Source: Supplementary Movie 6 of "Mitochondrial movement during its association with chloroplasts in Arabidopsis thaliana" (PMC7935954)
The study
The authors film mitochondria in mesophyll protoplasts (leaf cells with the wall removed by enzymes) and in intact leaf palisade cells by confocal laser-scanning microscopy. They track each mitochondrion, measure its speed, path and changes of angle, and use drugs to test what the cytoskeleton contributes.

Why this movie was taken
It is part of the drug tests. The protoplast comes from transgenic plants expressing MTS-Citrine, a yellow fluorescent protein targeted to mitochondria (shown green). Magenta is chlorophyll autofluorescence, marking chloroplasts. Protoplasts were treated with cytochalasin B, which disrupts filamentous actin (50 µM for 1 h before imaging in the standard protocol); DMSO was the control. Single panel, one protoplast. Numbered coloured lines are mitochondrial trajectories made with the Fiji plugin MTrackJ; they are an overlay, not fluorescence, and are already drawn in the first frame. Frames are 250 ms apart; the clock at top right runs from 0.00 to 29.75 s. Scale bar 10 µm.

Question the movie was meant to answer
How do mitochondria move, how far and along what kinds of path, when filamentous actin is disrupted?

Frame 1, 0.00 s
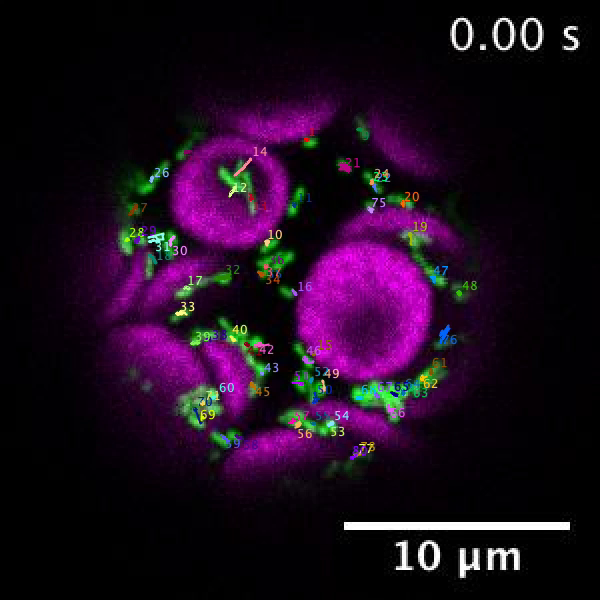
This mesophyll protoplast is a leaf cell stripped of its wall. In such cells a thin layer of cytoplasm, surrounding a large vacuole, carries the chloroplasts and mitochondria. Chlorophyll autofluorescence shows chloroplasts about 5–6 µm across, some face-on and others edge-on, while MTS-Citrine marks much smaller, round to rod-shaped mitochondria. Many mitochondria lie against chloroplast margins or crowd into the gaps between them; this closeness suits metabolite exchange in photorespiration, though an optical section cannot prove contact.

In plant cells generally, myosin XI motors pull organelles along actin filaments, giving mitochondria fast, directed runs interrupted by pauses and wiggling. Cytochalasin B disrupts those filaments, so the experiment asks what motion is left: thermal jiggling, drift in the cytoplasm, or transport on surviving actin or microtubules.

A single frame cannot show motion, but the overlaid trajectories, drawn in advance, preview it. Most are compact knots of a few tenths of a micrometre, shorter than many of the mitochondria themselves, and even the longest, such as track 14, spans only about 1 µm. This is what confined mitochondria without long-range transport would leave, consistent with actin loss, although actin is unlabelled and no DMSO control is shown here. The mitochondria remain mostly discrete, with several clusters that may reflect the drug or simply crowding between chloroplasts.

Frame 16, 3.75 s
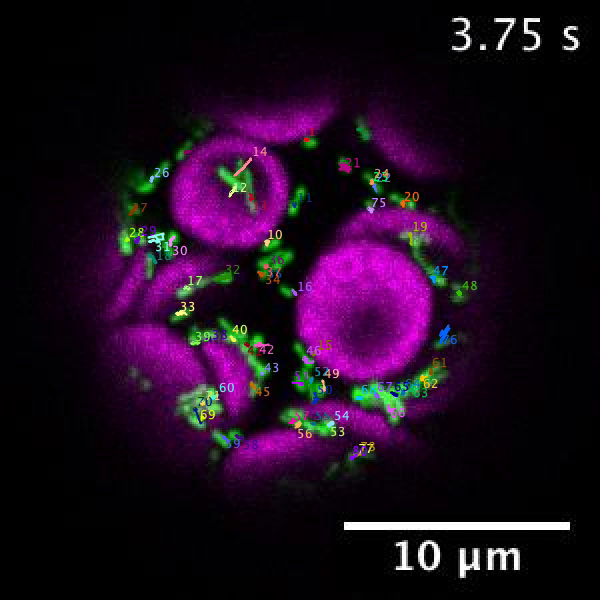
Over these 3.75 s the mitochondria stay where they were. Free single organelles, such as those at tracks 1 and 16, shift by no more than about 0.2 µm, close to the resolution limit, and the clusters between chloroplasts neither disperse nor gain members. A mitochondrion carried by myosin at even 0.5 µm/s would have covered nearly 2 µm, yet none makes such a run. The chloroplasts also hold position, so there is no sign of bulk streaming sweeping organelles along. This fits loss of actin-based transport, though short windows can also catch untreated mitochondria pausing.

The stillness hints at something beyond missing motors: an unattached particle this small in watery fluid would wander several micrometres in this time. The mitochondria are therefore probably restrained by viscous, crowded cytoplasm, by the thin layer between vacuole and chloroplasts, or by tethers to chloroplasts, ER or residual cytoskeleton. These frames cannot separate those possibilities.

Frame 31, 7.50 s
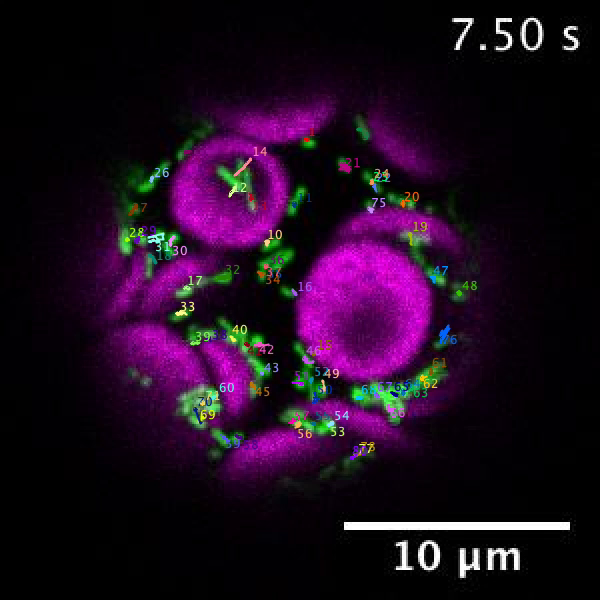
The mitochondria remain confined for a further 3.75 s. Those at tracks 1, 10 and 16 keep their places within about 0.1 µm, the rods at tracks 12–14 keep their angles over the chloroplast, and the crowded groups between chloroplasts hold their arrangement. No directed run or clear fusion or fission is visible. Confinement is not total: of two faint mitochondria lying over the chloroplast beside the patch at tracks 60 and 69–71, one has slipped about 0.25 µm and stopped, still apart from its neighbour. At the cell's lower edge near tracks 77–78, two mitochondria touch at an angle and shift slightly against each other.

Coincidental pausing is now a weaker explanation: dozens of mitochondria staying put for 7.5 s points to a cell-wide loss of transport, as expected if cytochalasin B has removed the actin tracks for myosin. Energy shortage could also stall myosin, and MTS-Citrine cannot exclude it, since fluorescence from protein already imported does not report current ATP supply. The unchanged rod angles suggest that rotation is restrained too, probably by crowding or tethering, though these frames do not identify the restraint.

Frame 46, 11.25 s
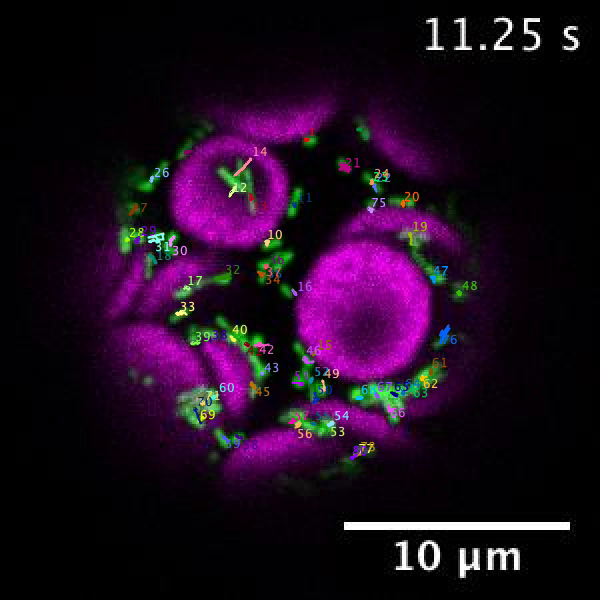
The mitochondria are still held in place, and the longer record now argues against slow transport as well as fast runs. Free organelles at tracks 1, 16 and 48 remain within roughly 0.2 µm of their earlier positions, and the rods over the chloroplast keep their arrangement. Sustained, directed travel at only 0.1 µm/s would have carried a mitochondrion more than 1 µm since the start, so neither residual actin nor microtubules appears to be driving steady transport here. For these free organelles displacement levels off as the observation lengthens; free diffusion would keep spreading them outward, so this favours a persistent restraint such as tethering or crowding.

Some mitochondria are held more loosely. At the lower edge near tracks 77–78, the two that touched at an angle come apart at about 8.5–9.5 s and leave a clear gap. They could be neighbours losing contact or the two halves of a dividing mitochondrion; without a septum marker or depth data the movie cannot say. Meanwhile the mitochondrion beside track 76, between the large chloroplast and the cell edge, has pivoted by some 15–20° while hardly moving its centre. Such pivoting suits attachment at one point better than encasement on all sides, but that is a guess.

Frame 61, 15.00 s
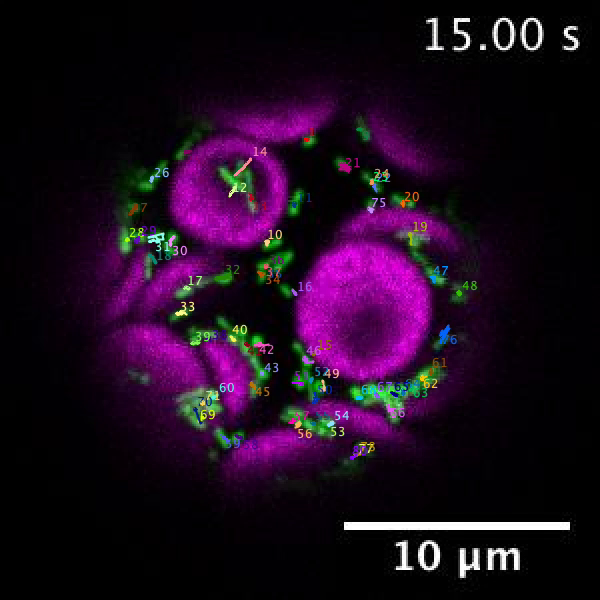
The mitochondria stay confined through the halfway point of the movie, with no directed run and no clear fission. The organelles at tracks 1, 10, 16 and 48 hold their places, and the groups between chloroplasts largely keep their arrangement. Even steady travel at 0.05 µm/s would have moved a mitochondrion about 0.75 µm since the start. The rods near track 14 have not visibly shifted along its roughly 1 µm line, so that track may record a later movement or uncertainty in locating a point along an elongated organelle.

The clearest change is an encounter. The two faint mitochondria over the chloroplast beside the patch at tracks 60 and 69–71 close from about 0.85 to 0.5 µm between their centres, at about 14–15 s, and now abut end to end. Mitochondria can therefore still meet by short-range jostling without a transport run. Two centres remain distinct, so this is contact rather than demonstrated fusion.

The chloroplasts are still. In other Arabidopsis work, actin helps both to move chloroplasts and to attach them to the plasma membrane (PMC4911103), so losing it need not by itself immobilise them. Here, tight packing and the absence of streaming probably keep them in place, and mitochondria wedged between them would share that restraint.

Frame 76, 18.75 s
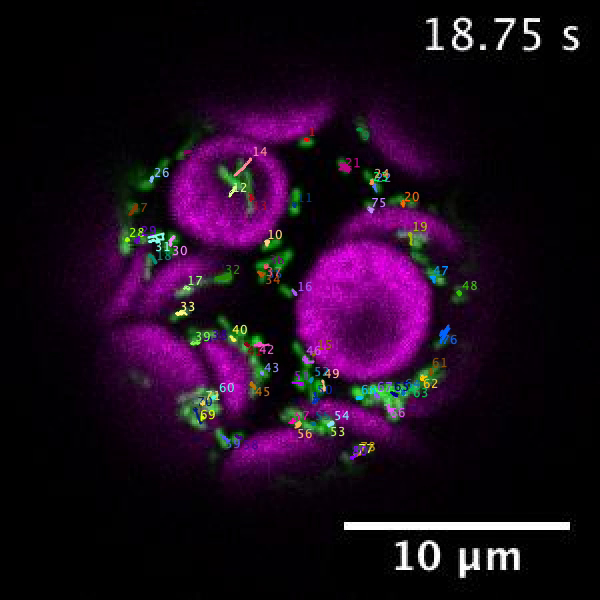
The mitochondria still make no directed run, but some elongated ones now turn on the spot. The rod at track 11 has swung by about 15–20° since the start, its projected length has shortened from about 1.2 to 1.05 µm, and it shows two lobes with a waist between them. Over the neighbouring chloroplast, the lower limb of the rod at track 13 begins to swing toward its partner from about 17.5 s. Rotation is therefore less restrained than translation. The waist could be an early constriction, but also a bend or a tip leaving the optical section, and the two lobes stay joined.

Free single organelles at tracks 1 and 16 remain within about 0.2 µm of their starting places. If this were free diffusion, so little spread over 18.75 s would imply a coefficient of roughly 0.001 µm²/s or less, hundreds of times lower than for a similar particle in water. The mitochondrion in the more open space near track 21 moves no more than those packed between chloroplasts, so wedging probably cannot be the whole explanation. A stiff, crowded cytoplasm or tethers, perhaps to ER, would act more generally. Without a DMSO control here, the share of this restraint caused by cytochalasin B remains unknown.

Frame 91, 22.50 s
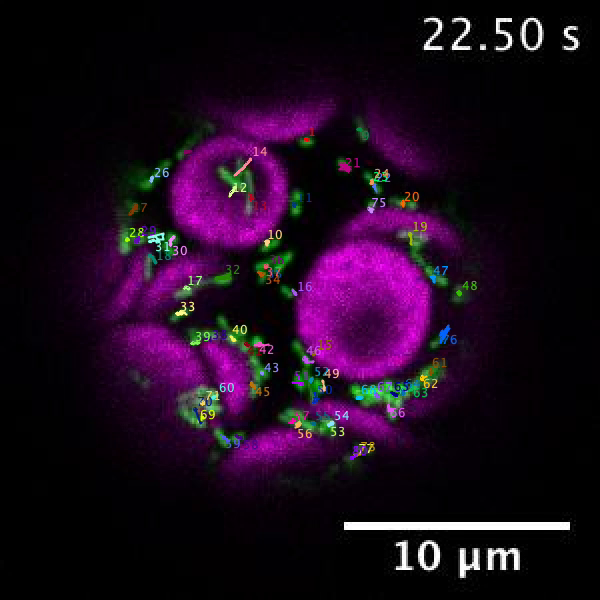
The rods over the chloroplast do not hold their angles: the lower limb of the one at track 13 completes a swing of about 15° by 20 s, carrying its tip roughly 0.2 µm, then stays near its new angle while the brighter rod beside it barely turns. A rod that pivots while its upper part stays put is probably held near that end, by a partner mitochondrion, the chloroplast surface or another tether. The single mitochondria at tracks 10, 11 and 16 keep their positions within about 0.2 µm, and most organelles keep the same neighbours after 22.5 s, with no run and no clear fusion or fission. At the lower edge near tracks 77–78, the two mitochondria that had parted come close again, lie side by side at about 20 s and still look distinct, as neighbours confined to a small shared space would.

Losing transport need not interrupt exchange between neighbours: small metabolites can diffuse across a sub-micrometre gap in milliseconds, so mitochondria beside chloroplasts could still trade photorespiratory intermediates. Mixing of the mitochondrial population should suffer more. In other plant work, mitochondria meet, fuse and divide frequently, and movement promotes those meetings; here, immobility probably limits encounters to near neighbours, although this record is too short to measure fusion rates.

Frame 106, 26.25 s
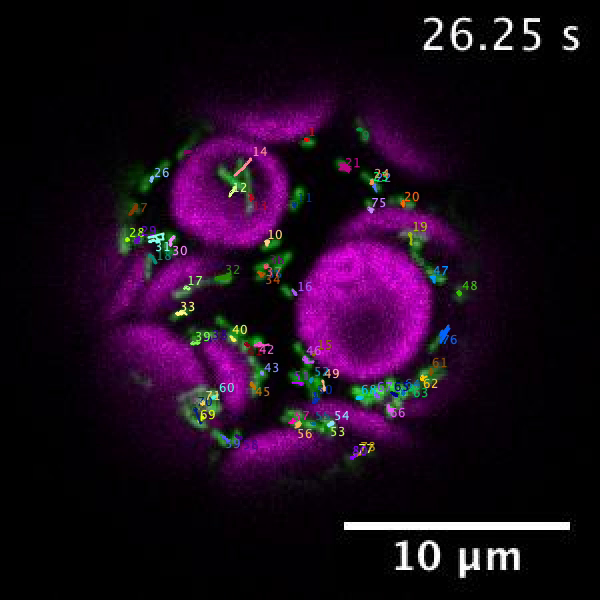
The mitochondria stay caged without transport, but their crowd loosens in places. The group at tracks 63–68, packed between the large chloroplast and the cell's lower edge, opens until a dark gap separates a bar-shaped part from a chain of small, rounded mitochondria by about 25–26 s. Its members therefore appear to be closely packed individuals rather than one fused body, and they spread by only a few tenths of a micrometre. The mitochondrion at track 76 pivots further, and the one at track 11 tilts back toward its earlier angle while shortening in projection, as if one end were leaving the optical section. Single organelles at tracks 1, 10 and 16 remain within about 0.1 µm of their starting places, with no run and no clear fusion or fission. The restraint is thus somewhat elastic or loose rather than rigid. The driving force is probably thermal, perhaps with small pushes from neighbours; a cell with working myosin would be expected to carry at least some mitochondria away by now.

The large face-on chloroplast keeps its internal structure. A ring of chlorophyll signal about 1 µm across near its margin stands out now but has been there since the start, so it is probably a lasting thylakoid arrangement. It may surround a stromal pocket or starch granule, since in Arabidopsis granules begin in pockets between thylakoids (PMC8626487).

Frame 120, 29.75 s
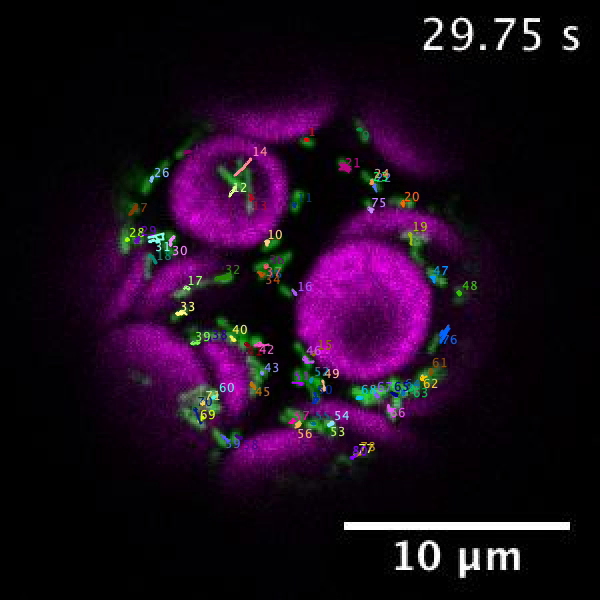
The mitochondria end the movie close to where they began, still confined and without any directed run or clear fusion or fission. Those at tracks 1, 10, 16 and 48 remain within about 0.2 µm of their starting positions after 29.75 s, a net drift below 0.01 µm/s. Each may jostle faster from moment to moment, but its steps cancel, leaving the compact, knotted paths of the overlay.

The exceptions are local. The mitochondrion beside track 76 has turned by about 50° since the start and shifted its centre some 0.3 µm. The rod at track 13 relaxes only partly toward its original angle. The one at track 11 ends bent, with a projected length near 0.85 µm, probably because part of it has tipped out of the section. The faint pair over the chloroplast beside the patch at tracks 60 and 69–71 still abut. The rods over the chloroplast never travel along track 14's line, so it more likely reflects uncertain localisation or a switch between neighbouring rods than a run.

For this cell, the answer is restricted wiggling and pivoting with no sustained transport. That supports actin as the main track for long-range movement, with crowding or tethers probably limiting what remains; proof needs the DMSO comparison and evidence of actin loss.

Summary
In plant cells generally, myosin XI carries mitochondria along actin filaments, mixing them through the cytoplasm. In this cytochalasin B-treated protoplast, MTS-Citrine-labelled mitochondria stay beside chloroplasts and in the gaps between them from 0.00 to 29.75 s. By 7.50 s none had made a visible run, and by 15.00 s even slow, steady travel would have shown. At 29.75 s free mitochondria such as those at tracks 1, 16 and 48 lie within about 0.2 µm of where they began. Some elongated ones turn in place: the rod at track 13 swings by about 15° between 17 and 20 s, that at track 11 tilts and shortens in projection, and that beside track 76 pivots by about 50° over the movie. Two mitochondria near tracks 77–78 part at about 9 s and later meet again, a faint pair over one chloroplast comes into contact at about 15 s, and the cluster at tracks 63–68 opens by 25–26 s. Fusion or fission is not established, and chloroplasts hold position. Lost actin tracks probably explain the missing runs; crowding or tethers probably restrain the remaining wiggling. MTS-Citrine dims by about 20%, probably through bleaching.

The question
The movie answers the question partly. Mitochondria wiggle and pivot in place, with net shifts of about 0.2 µm or less for most single organelles and a few tenths of a micrometre for the loosest. Their displacement levels off at roughly 0.08 µm (root mean square), above the 0.03–0.04 µm error seen in the study's fixed-cell movie, so the wiggling is real. The overlaid paths are mostly compact knots; the longest, track 14, spans about 1 µm without a visible matching run. In the study's companion movie of a protoplast not described as drug-treated, the mitochondrial pattern is largely rearranged within 7.5 s, whereas here it is nearly unchanged. In Arabidopsis root hairs, depolymerising actin with latrunculin B also immobilised most mitochondria (PMC2694364). The cause is still less certain here: actin is unlabelled, no DMSO or pre-drug record of this cell is shown, and this is one cell in one optical section. Crowded clusters and motion in depth are poorly resolved.

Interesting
1. The rounded MTS-Citrine patch nearly 2 µm across, at tracks 60 and 69–71, is a tight cluster of at least six separate bright bodies from the start, more clearly resolved as the signal dims. I am fairly sure it is not one ring-shaped mitochondrion; what holds it together is unknown. Clustering could follow actin loss or exist without it. Counting cluster sizes before and after the drug in the same cell would test this.

2. Rod-shaped mitochondria lie over the dim centre of one chloroplast throughout, and one pivots there as if held near one end. They may be tethered to the envelope or sit in a pocket. Their persistence and the swing are clear; the attachment is a guess, since overlap in depth could look the same. 3D imaging with an envelope marker or electron tomography would decide.

3. Mitochondria rotate more freely than they travel, most clearly at track 76. A single-point tether would allow this, and so would an elongated gap between chloroplast and cell edge. Confidence in the pivot is high, in its cause low. Imaging the ER and testing tether mutants, with fixed cells as the error measure, could separate these.

